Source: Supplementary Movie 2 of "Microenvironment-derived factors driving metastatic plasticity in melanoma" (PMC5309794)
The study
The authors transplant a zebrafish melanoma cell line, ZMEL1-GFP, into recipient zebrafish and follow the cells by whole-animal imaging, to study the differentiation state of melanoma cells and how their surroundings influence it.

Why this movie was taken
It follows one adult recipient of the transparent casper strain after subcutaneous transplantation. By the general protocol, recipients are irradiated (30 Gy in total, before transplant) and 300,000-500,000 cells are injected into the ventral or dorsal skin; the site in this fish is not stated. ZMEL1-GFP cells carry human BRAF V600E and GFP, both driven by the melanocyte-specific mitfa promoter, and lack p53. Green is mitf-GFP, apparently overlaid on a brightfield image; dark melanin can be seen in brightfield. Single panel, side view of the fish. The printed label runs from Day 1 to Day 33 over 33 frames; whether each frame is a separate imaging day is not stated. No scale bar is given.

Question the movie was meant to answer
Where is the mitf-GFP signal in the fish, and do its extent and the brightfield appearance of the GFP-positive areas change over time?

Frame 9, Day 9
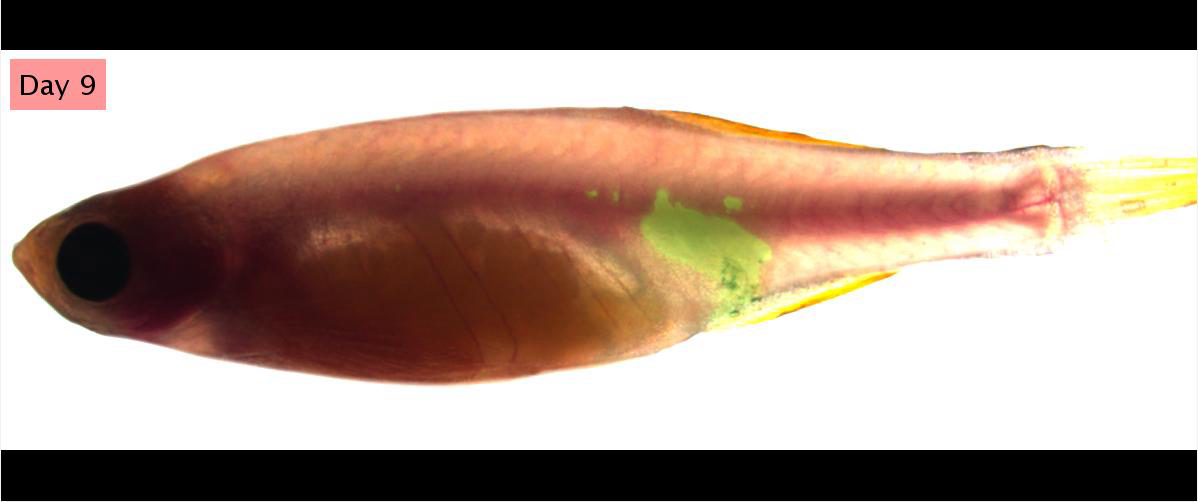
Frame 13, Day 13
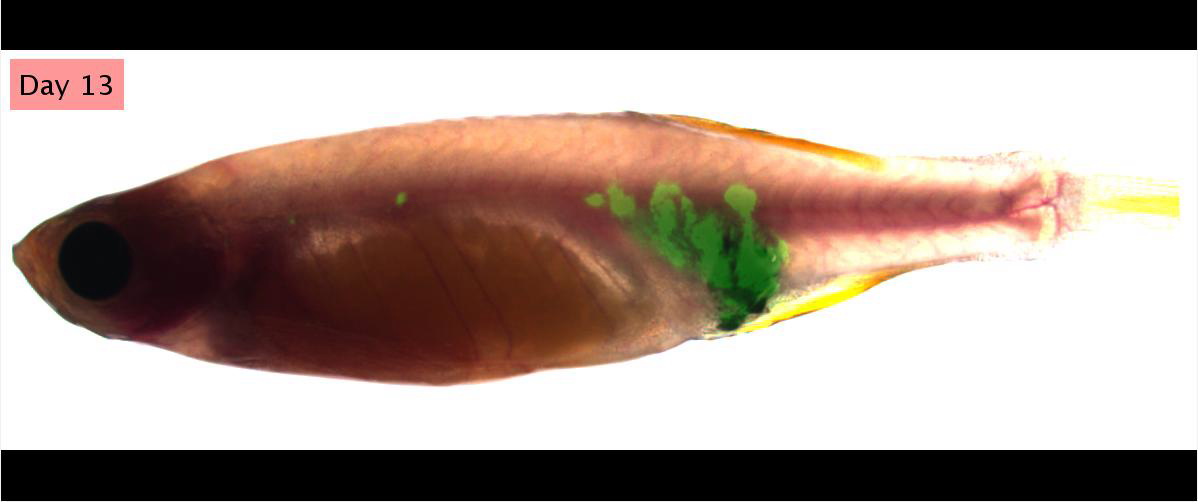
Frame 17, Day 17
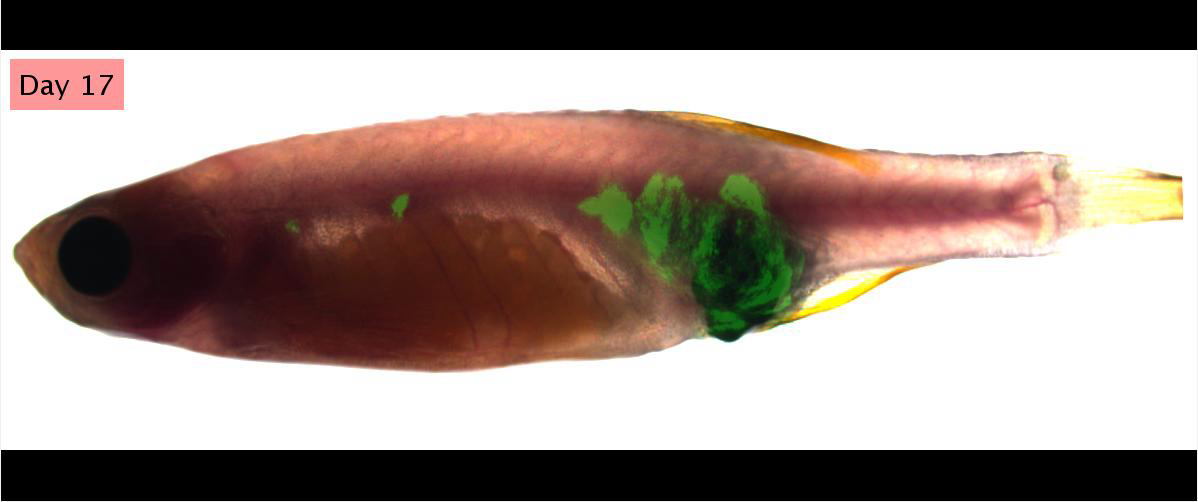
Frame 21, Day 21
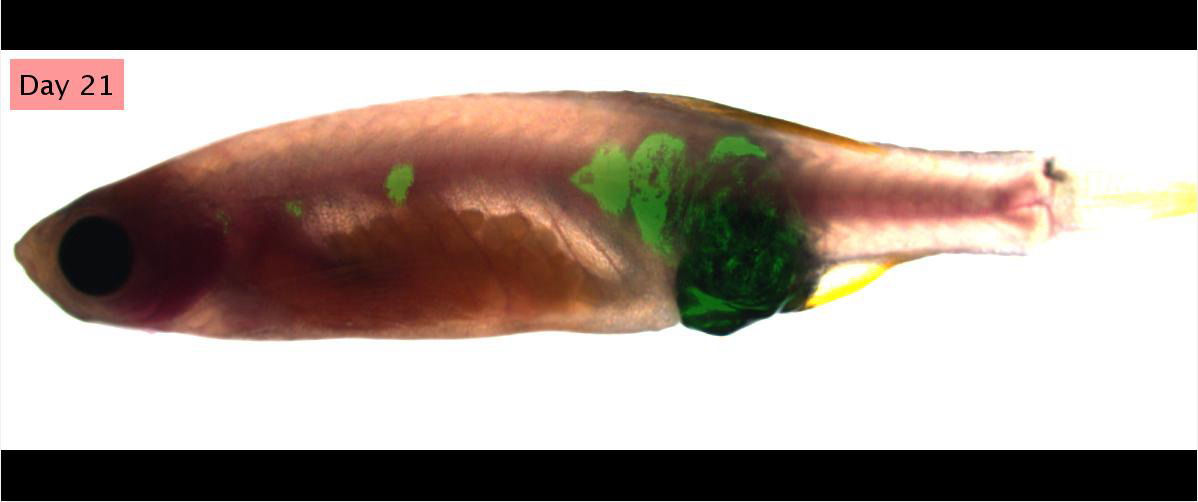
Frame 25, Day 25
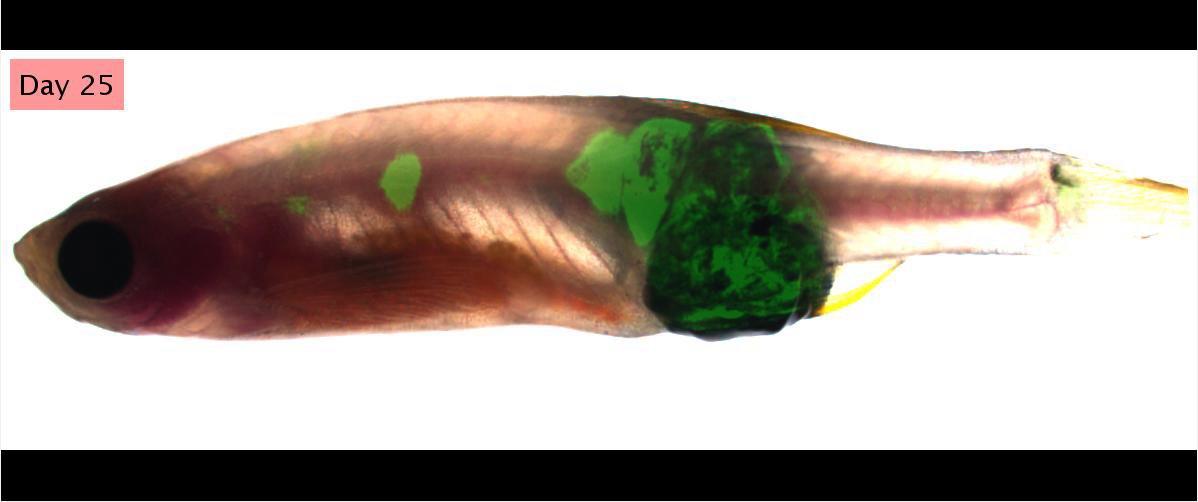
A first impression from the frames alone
The distant deposit grows before it darkens, and the darkness seems confined to one side or depth. It stays almost clear on this flank, although the notes report dark tissue at its position in Movie 1 from about Day 19 and clear by Day 21, against about six days to first flecks in the primary. Repeated growth-then-darkening suggests pigmentation depends on colony size, age or local signals. The two-sided difference also suggests a layered colony with less pigmented tissue facing this flank. GFP overlaid on brightfield can mask darkness, and the matching of flanks is inferred.

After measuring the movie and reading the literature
Distant melanoma spot looks dark from one side
In one fish, a melanoma deposit far from the injection site glowed green for about eight to ten days before it looked dark, and it looked dark from only one side; the green-then-dark order is already the paper's own finding, and the one-sidedness can largely be explained because even sharp dark marks on one side of this fish cannot be seen from the other.

A melanoma deposit appears far in front of the injected tumour, under the spine and above the swim bladder. In Movie 2 it is a just-visible green speck on Days 8-9, clear by Day 10, and almost 4,000 pixels by Day 33. The red channel shows brightfield with little effect of the GFP overlay. On this flank the deposit is hardly dark: 0.85-0.87 of its surroundings on Days 20-29, which by Days 25-29 is within ordinary variation along the body (20 and 21 of 126 other placements are as dark).

Movie 1 very probably shows the same fish from the other side: outlines match by day, but surface marks and the shape of the primary differ. Movie 2's GFP outline, mapped onto Movie 1, falls on a spot that darkens from about Day 18 to 0.49 by Day 29; on Days 21, 25 and 29, 0 of 126 other placements are as dark. The observation holds, for one deposit in one fish.

The interpretation holds only in part. The deposit darkens 8-10 days after GFP becomes visible; the primary, green on Day 1, darkens between Days 7 and 9. Both are within the paper's 7-14 days. A size rule is neither shown nor excluded: a smaller neighbour darkens on the same day, but it has no GFP in Movie 2 and may not be tumour.

The flank difference is largely optical. Three of three sharp dark features in Movie 1 that lack GFP in Movie 2 cannot be seen in Movie 2 at all. Pigment near the Movie 1 flank would therefore be hidden from the other side. That the GFP-bright cells facing Movie 2 are truly poor in melanin is likely but inferred. One uneven colony cannot be told from two facing ones, and no cause was tested; sections would decide.

The source paper reports and pictures the main sequence: Fig. 1a marks this deposit as unpigmented at Day 14 and pigmented at Day 28, and a second cell line pigmented in 5 of 5 fish by Day 14. It does not discuss flanks in what I read. One caution remains: Fig. 1a's green panels carry Movie 1's surface marks beneath a GFP pattern like Movie 2's, and in 6 of 6 frames from Day 13 fine GFP gaps follow Movie 2's brightfield and not Movie 1's. The figure probably joins opposite flanks, so it does not show that the GFP-bright cells are the pigmented ones. This is a visual inference, and the paper's other evidence, such as RNA sequencing, does not depend on it.

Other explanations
1. Two facing deposits, an unpigmented one towards Movie 2 and a pigmented one towards Movie 1. About 0.3, raised after the last test. For: small Movie 1 spots show no GFP in Movie 2 (2 of 2 spots), so GFP may not be seen through the body; the place is under the spine, and kidney is a known target in casper fish. Against: matching position and growth.
2. Pigmentation waits for colony size. About 0.1; neither shown nor excluded with n = 1 deposit. Against: a smaller neighbour darkens on the same day and becomes blacker (Day 21: 42 px, 0.34, against 616 px, 0.55). This is weak evidence: that spot has no GFP in Movie 2, so it is not proven to be tumour and its cell number is unknown.
3. Movie 1 darkness is host tissue. About 0.04. Against: new from Day 18, grows, and 0 of 126 other placements match.
4. GFP overlay hides melanin. About 0.05. Against: black is visible in red under green in the primary.
5. Day 18 step is partly focus or exposure. About 0.3 that it shifts onset by 1-2 days.
6. Different fish. About 0.03.
Rivals 2 and 5 can coexist with the main reading.

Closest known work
NEAREST: PMC5309794 (opened; source). Same fish, same deposit, same GFP-then-pigment order. What is left: daily onset for this deposit, the difference between flanks and its likely optical cause, and the caution on the Fig. 1a merge. None is a new biological result.
PMC4735845 (opened at passages): GFP-positive melanoma metastases in adult rag2 casper fish by serial imaging, with sections checked for pigmentation and anti-GFP; one line lost pigment on passaging and spread to the kidney. Same type of experiment; in the passages read, no two-flank comparison or delay per deposit.
PMC5613480 (opened at passages): ZMEL1 cells followed for two weeks in adult casper fish; pigmentation of metastases is not followed in the passages read.
PMC10073193 (abstract only): melanin hampers optical imaging of melanoma tissue.

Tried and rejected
Overlay masking as the only cause: not supported. Longer delay than the primary: not supported, n = 1 each. Size rule: not supported, but not excluded, because the small comparison spot lacks GFP. My earlier claim that Movie 2 shows a faint shadow of the deposit: withdrawn as a detection, since 20 and 21 of 126 other placements are as dark on Days 25 and 29. Different fish: not supported, although the best-matching day is off by several days in some frames. GFP in Movie 2 borrowed from the Movie 1 view: not supported from Day 12-13, uninformative before. Dark belly smudge, Days 19-28: lies below the deposit and not counted. Days 30-33 of Movie 1 not used for timing.

